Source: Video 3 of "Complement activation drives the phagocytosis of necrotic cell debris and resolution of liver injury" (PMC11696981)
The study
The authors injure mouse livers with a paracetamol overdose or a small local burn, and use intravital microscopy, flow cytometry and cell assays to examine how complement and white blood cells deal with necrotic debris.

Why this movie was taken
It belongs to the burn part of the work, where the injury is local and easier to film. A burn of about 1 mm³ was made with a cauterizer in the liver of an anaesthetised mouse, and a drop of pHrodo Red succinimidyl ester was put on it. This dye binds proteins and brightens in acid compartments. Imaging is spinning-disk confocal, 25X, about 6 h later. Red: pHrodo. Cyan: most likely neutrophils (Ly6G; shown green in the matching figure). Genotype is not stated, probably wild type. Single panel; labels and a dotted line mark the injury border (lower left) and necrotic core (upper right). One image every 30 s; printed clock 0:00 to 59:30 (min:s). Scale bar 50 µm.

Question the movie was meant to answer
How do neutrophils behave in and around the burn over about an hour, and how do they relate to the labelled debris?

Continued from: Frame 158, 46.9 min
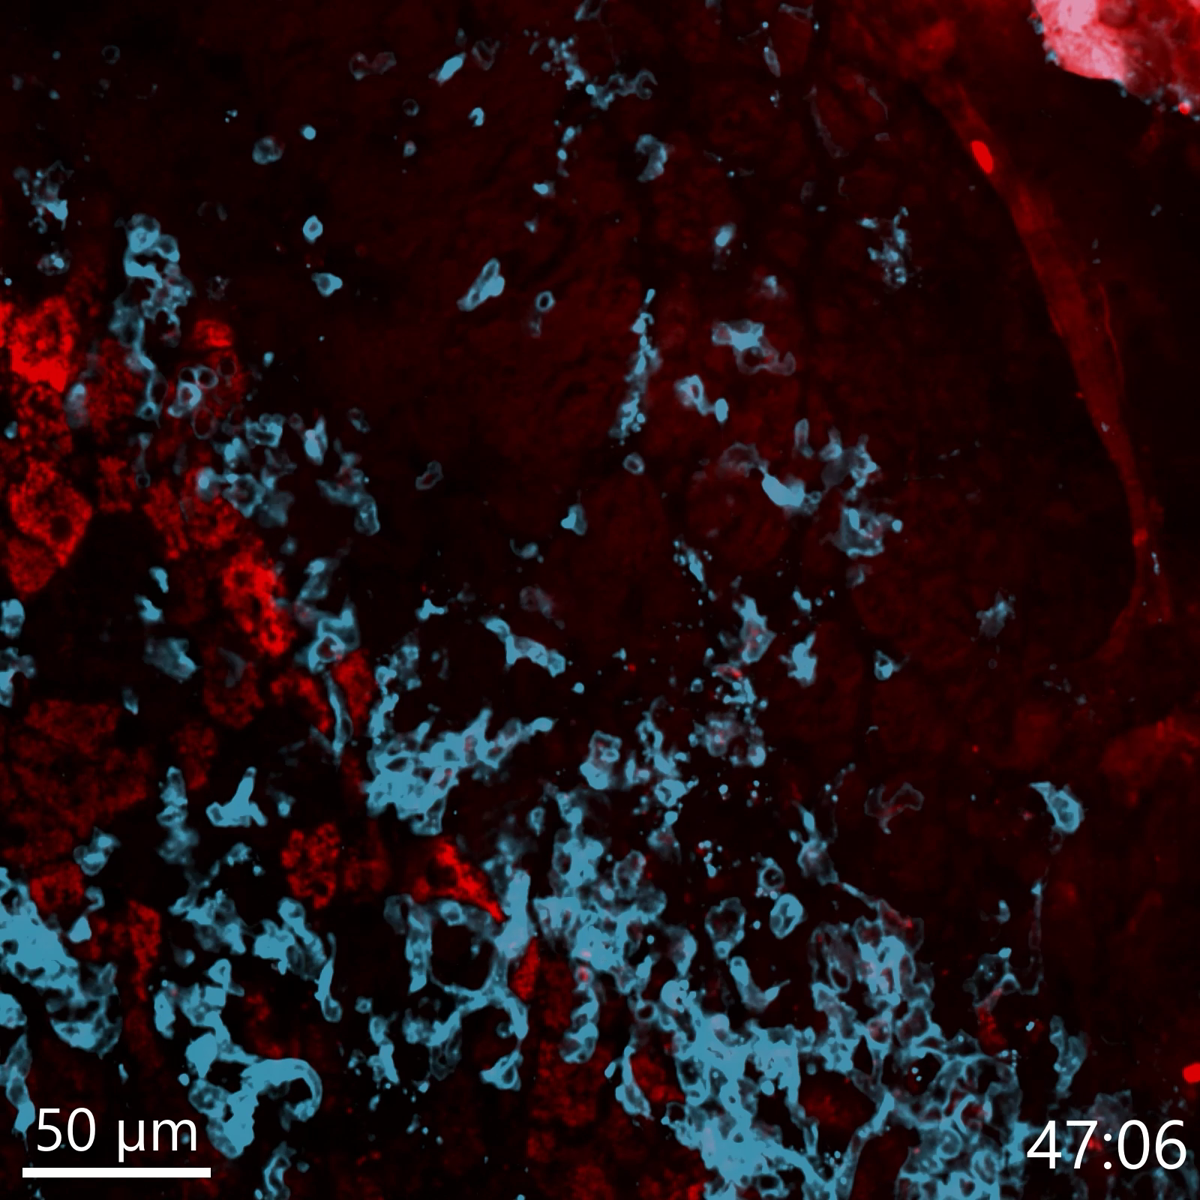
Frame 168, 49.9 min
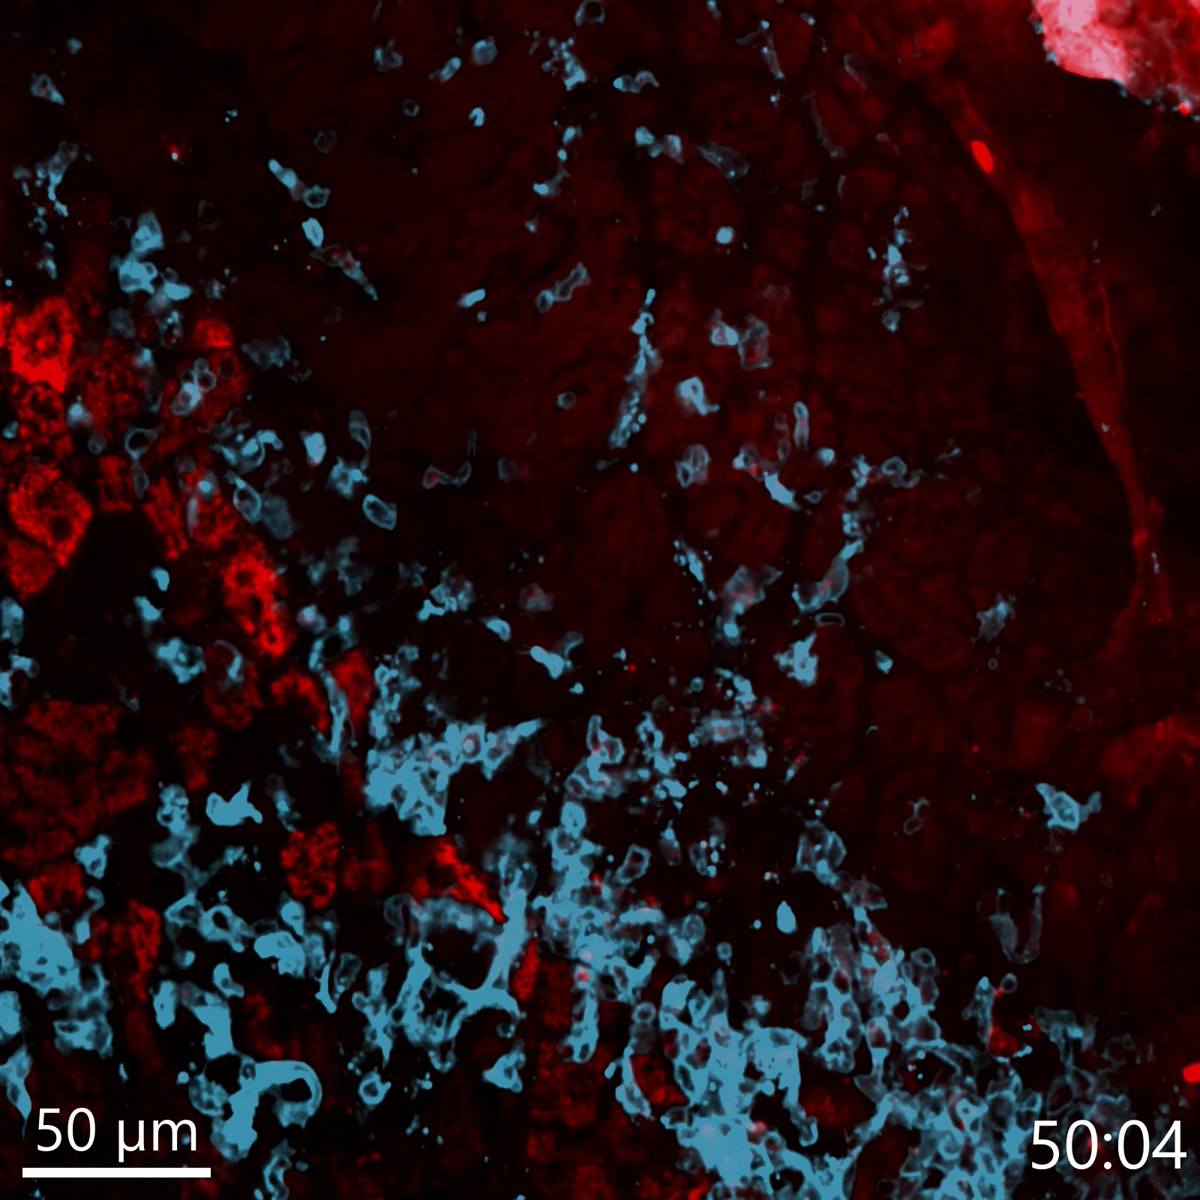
Neutrophils in the outer burn keep switching between crawling and clustering, without a net advance on the core. Deeper in, a loose group near the stationary column opens into a string roughly 35 µm long that reaches toward the border, perhaps along a shared matrix track. Several isolated cells also lengthen, while a cluster at the border resolves into separate outlines. The cell left from the broken strand shifts its bulk a few micrometres coreward, leaving a small Ly6G-positive piece behind, probably a retracting rear or a second cell.

The pHrodo cargo that merged with the border-side cluster briefly shows again inside a Ly6G outline, which supports carriage. The deeper pHrodo patch creeps about 5 µm farther toward the border and draws in from a stretched to a compact, granular body. A neutrophil lies across its coreward end, but no clear Ly6G rim follows the whole patch, so a neutrophil carrier is possible and a Ly6G-negative phagocyte fits too.

One neutrophil beside the swarm changes from an open outline to a compact, then smaller body; rounding, death or movement out of plane would all fit. Border cells keep their signal.

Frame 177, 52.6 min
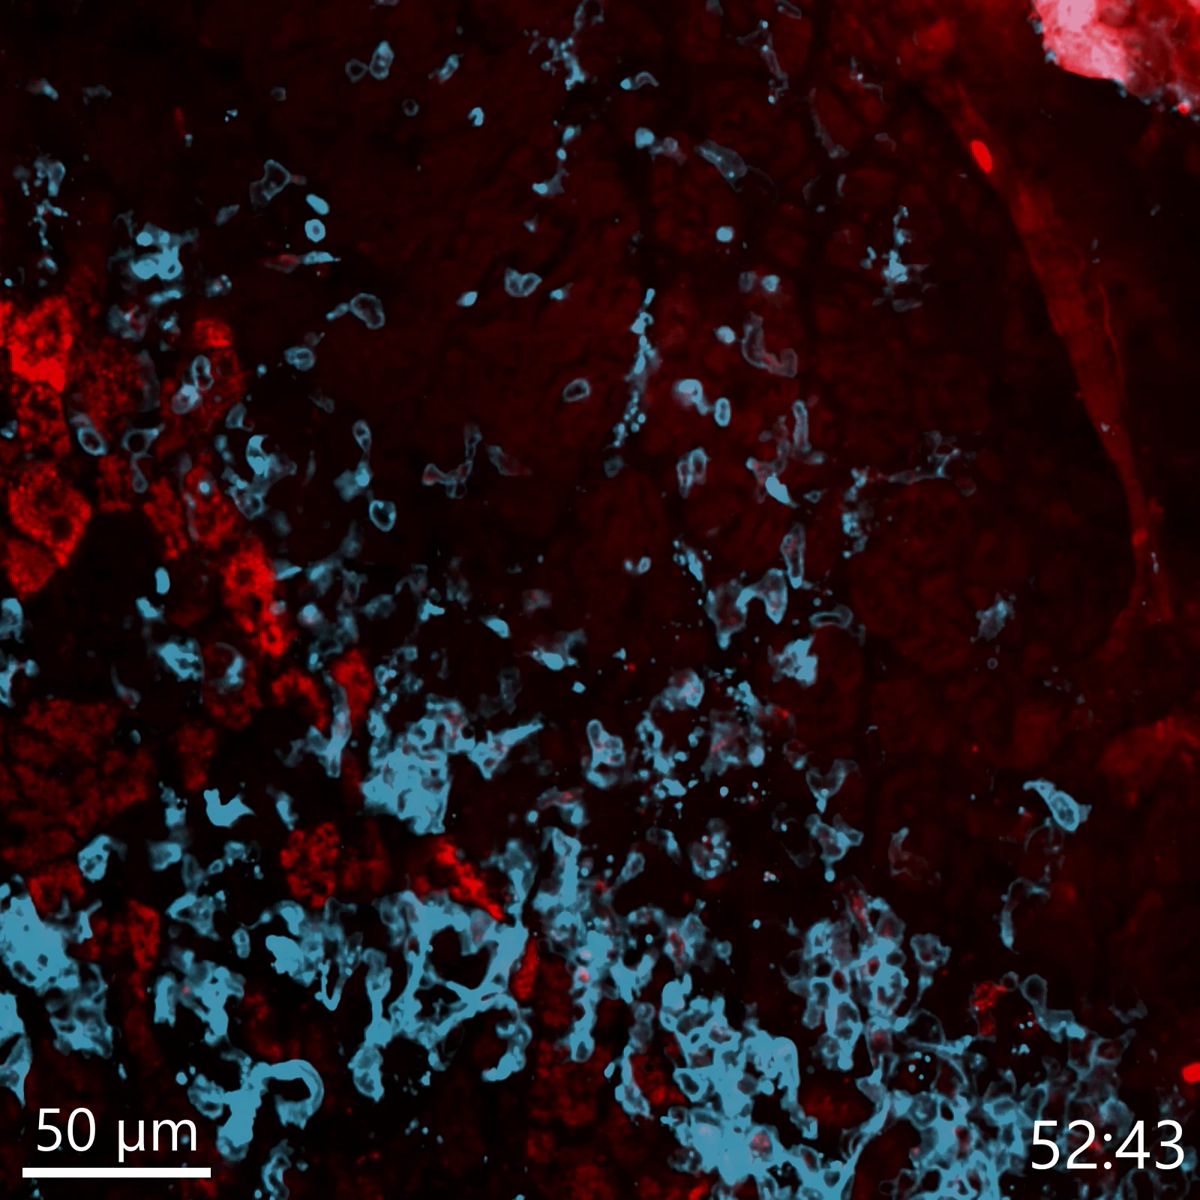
The neutrophils are packing more tightly around a bright border cell while their deeper strand comes apart, so exchange between foci continues without a clear advance. Beside that border cell, neutrophils have ringed a dark space about 20 µm wide for many minutes; its upper side, next to the border cell, now thickens and the space begins to narrow. Such a shape could come from neutrophils crowding in sinusoids around an unlabelled hepatocyte, though cells rising into focus may add to it. The border cell keeps its signal.

The string near the stationary column loses its border-side half, leaving separate elongated cells nearby. This makes a lasting shared track less likely. The neutrophil left from the earlier broken strand rounds up in place, probably pausing.

The deeper pHrodo patch, which had been working toward the border, reverses: it slips away from the neutrophil beside it, stretches, and gathers again about 10 µm coreward, near 4 µm/min. A crawling phagocyte explains a reversal at that speed better than dragged debris. It leaves the Ly6G-positive cell behind and carries no clear outline of its own, so a Ly6G-negative phagocyte, perhaps a macrophage, now looks more likely. The stationary column holds.

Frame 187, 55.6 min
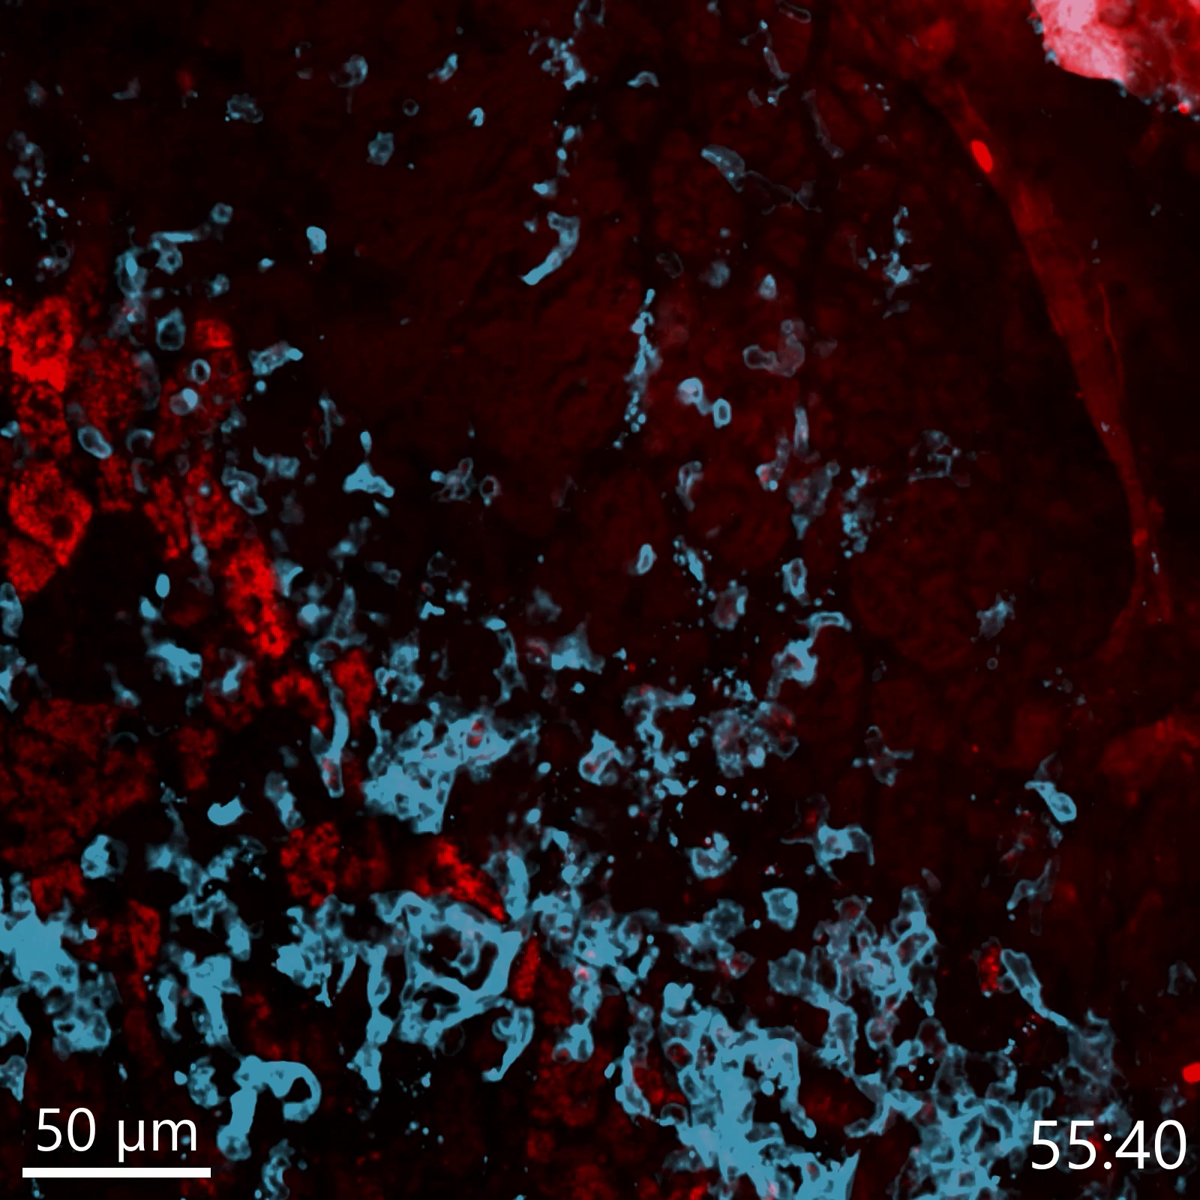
Neutrophils inside the burn are still reshuffling locally, and one now offers a clearer case of uptake. In the dense cluster against the border cells, a pHrodo body that was faint among the Ly6G signal shifts roughly 8 µm and becomes framed by a distinct Ly6G outline that persists over about 1.5 minutes. That favours acidified debris inside a neutrophil, although depth could still mislead.

The swarm farther along the border loosens: its packed outlines spread into a mesh, and a separate neutrophil appears at its coreward edge. Deeper in, a rounded neutrophil elongates to about 20 µm toward a beaded Ly6G strand, perhaps following a former sinusoid, while the stationary column holds.

Faint Ly6G strands now narrow the dark space inside the arch, making an intact hepatocyte there less certain unless these cells lie above or below it. The granular patch at the swarm's far end shifts several micrometres coreward beside a stretching neutrophil, but its carrier remains unresolved.

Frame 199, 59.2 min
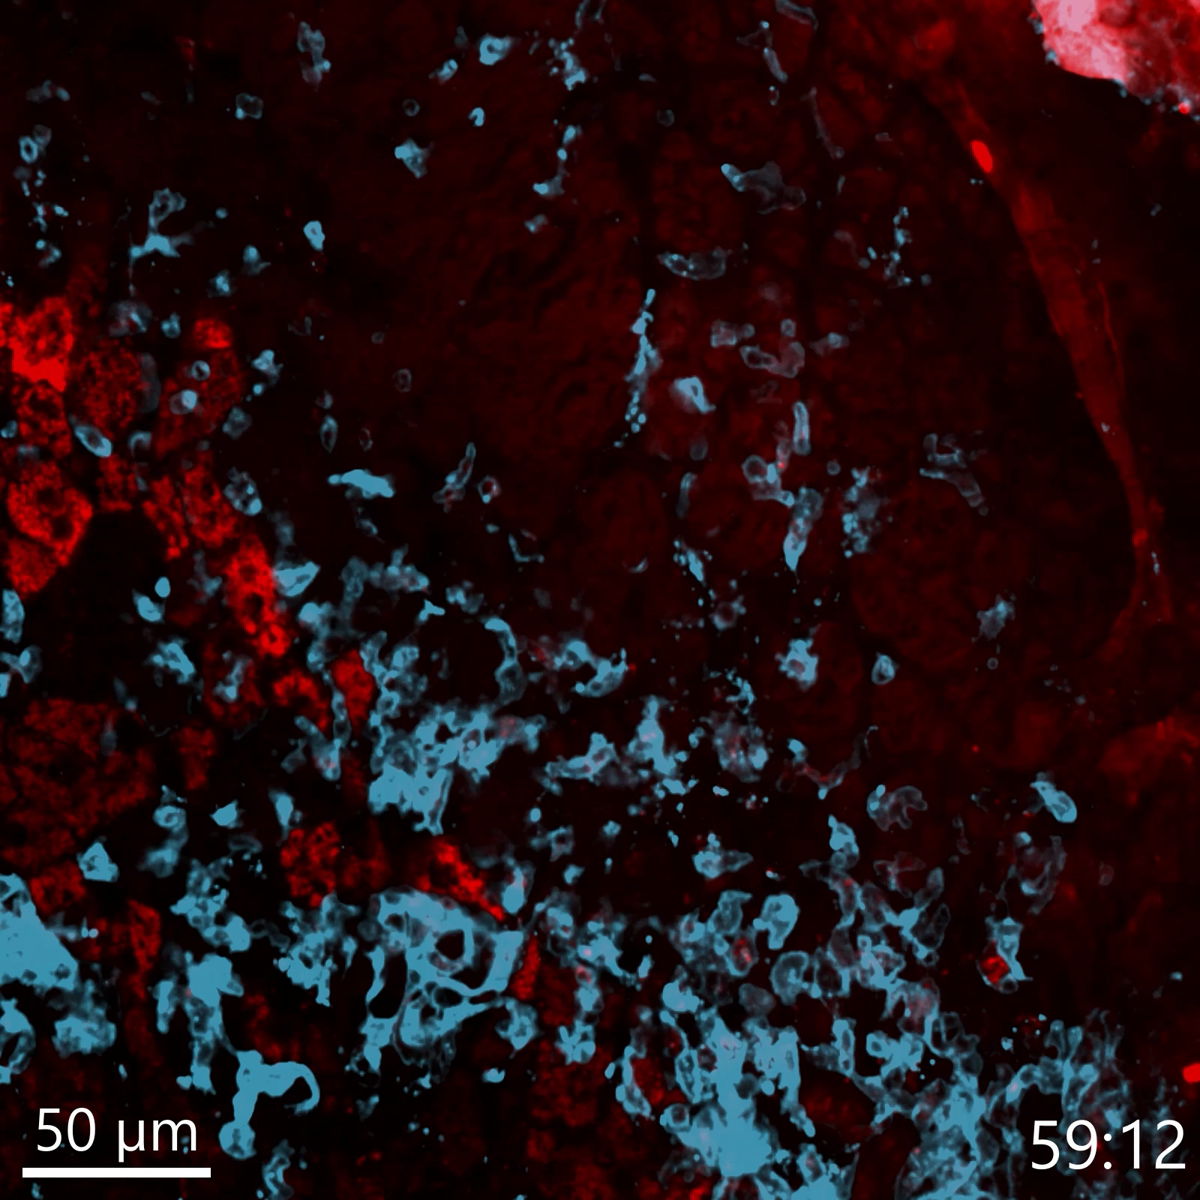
The neutrophils end the hour still turning over within foci near the border. Beside the swarm's far end, the neutrophil next to the granular pHrodo patch pulls in its long rear and becomes compact, while the patch rounds up, barely moves and ends at least partly framed by Ly6G. That could be engulfment by this neutrophil. But the patch had crawled on its own before they met, so the neutrophil may instead be pressed against a Ly6G-negative phagocyte carrying the debris.

A second pHrodo body, within the swarm, brightens early and stays framed by Ly6G for about three minutes almost without moving, as expected of acidified cargo in an arrested neutrophil. The uptake called clear at 55.6 minutes now looks weaker: that body dims, shifts several micrometres and loses its frame.

At the coreward edge, a stretched neutrophil rounds up while others link into a short string. Bright border cells and the dead parenchyma persist, so neutrophils have visibly handled fragments over this hour without clearing the burn.

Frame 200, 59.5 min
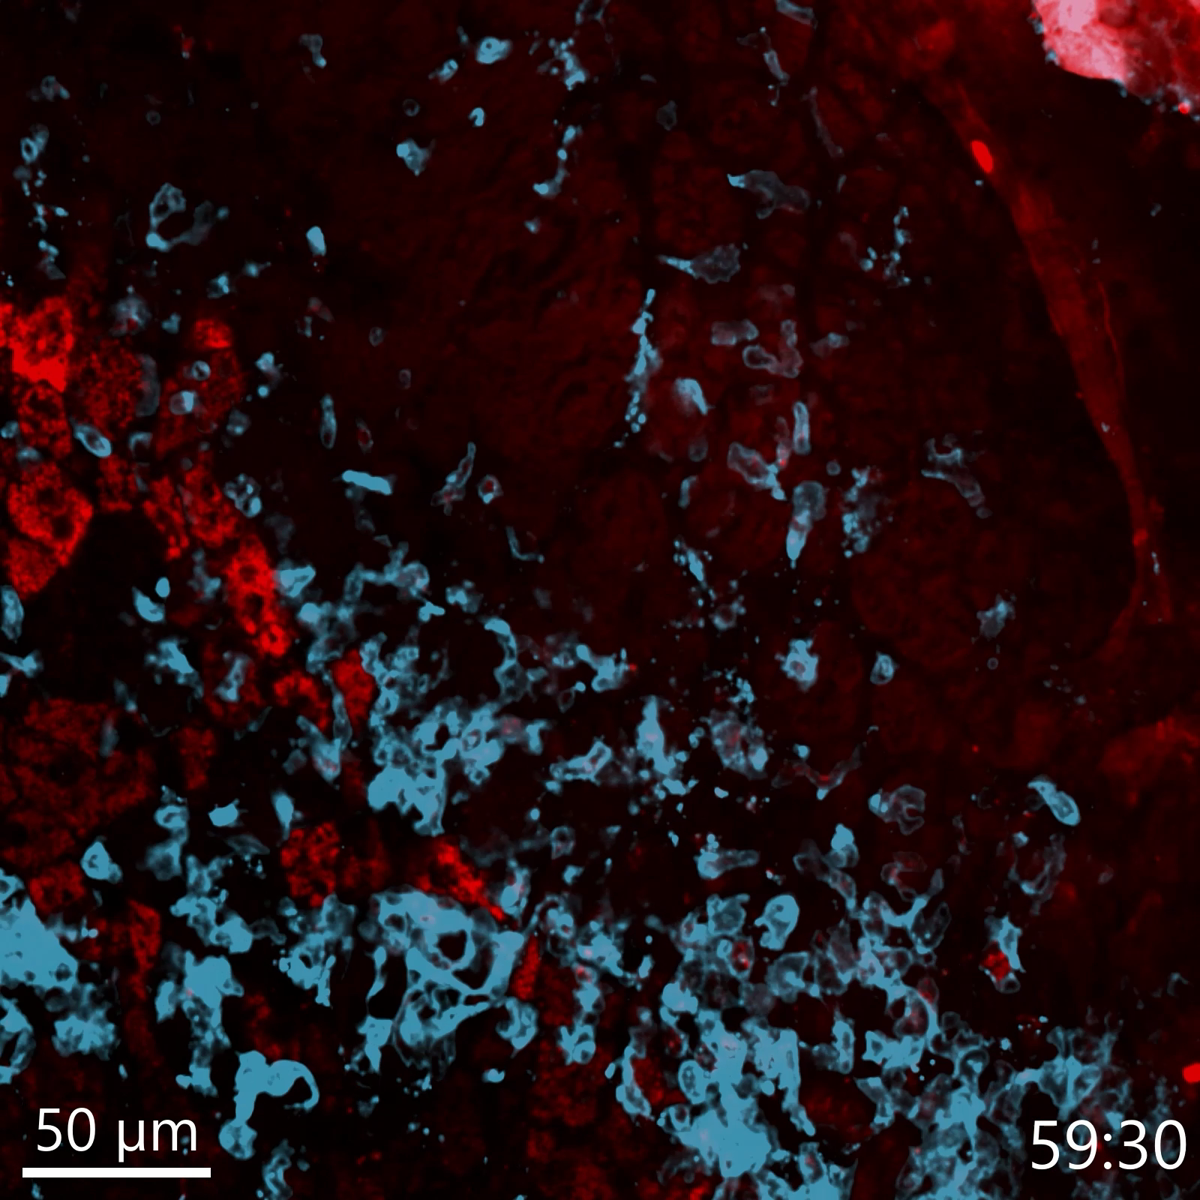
The neutrophils mostly hold their arrangement over these last 18 s, with only small changes in shape. Just beyond the stationary column, one deeper neutrophil gathers its body at the end facing the core and leaves a thin rear behind, as expected of a crawling cell pushing its contents forward. Its bulk shifts only a few micrometres, so this does not show a directed advance.

The pHrodo body within the swarm stays framed by Ly6G, still fitting acidified debris in an arrested neutrophil. The granular patch at the far end stays against its compact neutrophil but is only partly framed, so engulfment remains possible rather than shown.

The arch, the bright border cells and the dim dead parenchyma do not visibly change. The movie therefore ends with neutrophils concentrated on both sides of the border and probably handling small fragments, while most of the burn remains. It does not show whether complement guides them.

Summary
By about 6 h after the burn, neutrophils have already entered the dead liver and more keep arriving. They crawl through its remaining matrix and cluster with one another, and some probably take up small fragments of labelled protein. At 0:00 they are scattered, with one 40 µm cluster. By 15:07 a second, larger swarm fills the outer burn, probably through attraction between neutrophils. From about 22 min it loosens, and by 47:06 the densest groups lie nearer the border and among living hepatocytes, an arrangement that lasts to 59:30. Ly6G cover doubles in the outer 60 µm of the burn by 35:36 (13 to 27%) and then stays level, but on the living side it climbs through the hour (7 to 24%). It stays below about 9% deeper in. A somewhat brighter stain may add to the rise, but net recruitment is likely. Some pHrodo bodies travel at crawling speed, while others stay fixed. The necrotic parenchyma near the core is not visibly cleared. One border cell loses its acid signal by about 7 min, and three dimmer living-side hepatocyte areas follow between about 6 and 30 min; brighter neighbours keep theirs. The Ly6G outlines are absent for about 12 min (23:16–35:02) because only pHrodo is displayed.

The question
The movie answers partly. It clearly shows behaviour: neutrophils swarm, disperse and regroup on both sides of the border instead of advancing on the core (0:00, 15:07, 47:06, 59:30). A minority crawl deeper, in both directions. Their relation to debris is less certain. When the outlines return at 35:36, just over half of the small pHrodo spots in the outer burn fall within them, against about a third expected from crowding, and the excess is clearer where neutrophils are sparse. That supports uptake by some neutrophils, but many spots lie outside, several proposed carriers became doubtful, and overlap in depth remains possible. Human neutrophil phagosomes have been found alkaline (PMC6405516), so pHrodo may miss their cargo and favour other phagocytes. Contact often leaves debris unchanged. Clearance of the burn is not shown, and nothing here tests complement.

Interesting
Living-side hepatocytes lose acid signal in patches. Three areas, together about 1,600 µm², go dark between about 6 and 30 min and do not recover. One goes from granular to diffuse to dark, as the first border cell did. Neighbours stay bright, which argues against bleaching or a general focus shift. Neutrophils fill these areas mostly after the signal has gone, so they may be following injury rather than causing it. Moderately sure of spreading lysosomal damage; film full depth with a lysosomal pH sensor and a death dye, with and without neutrophil depletion.

One bright pHrodo body deeper in the burn moves like a cell. It stays nearly still until about 34 min, crawls about 40 µm toward the border by 50:04, then reverses about 20 µm coreward by about 57 min, mostly without a clear Ly6G outline. It could be a macrophage or monocyte full of acidified debris. Moderately sure of the movement, unsure of the cell; add macrophage and monocyte markers.

Beaded Ly6G-positive tracks persist in place. The deep column stays for the hour, thickest at about 15 min and later thinner, and beads remain where the second swarm loosened. They may be membrane trails, extracellular traps or dead neutrophils, rather than living cells in a dead sinusoid. Moderately sure they are remnants; stain for DNA, citrullinated histone, viability and endothelium.

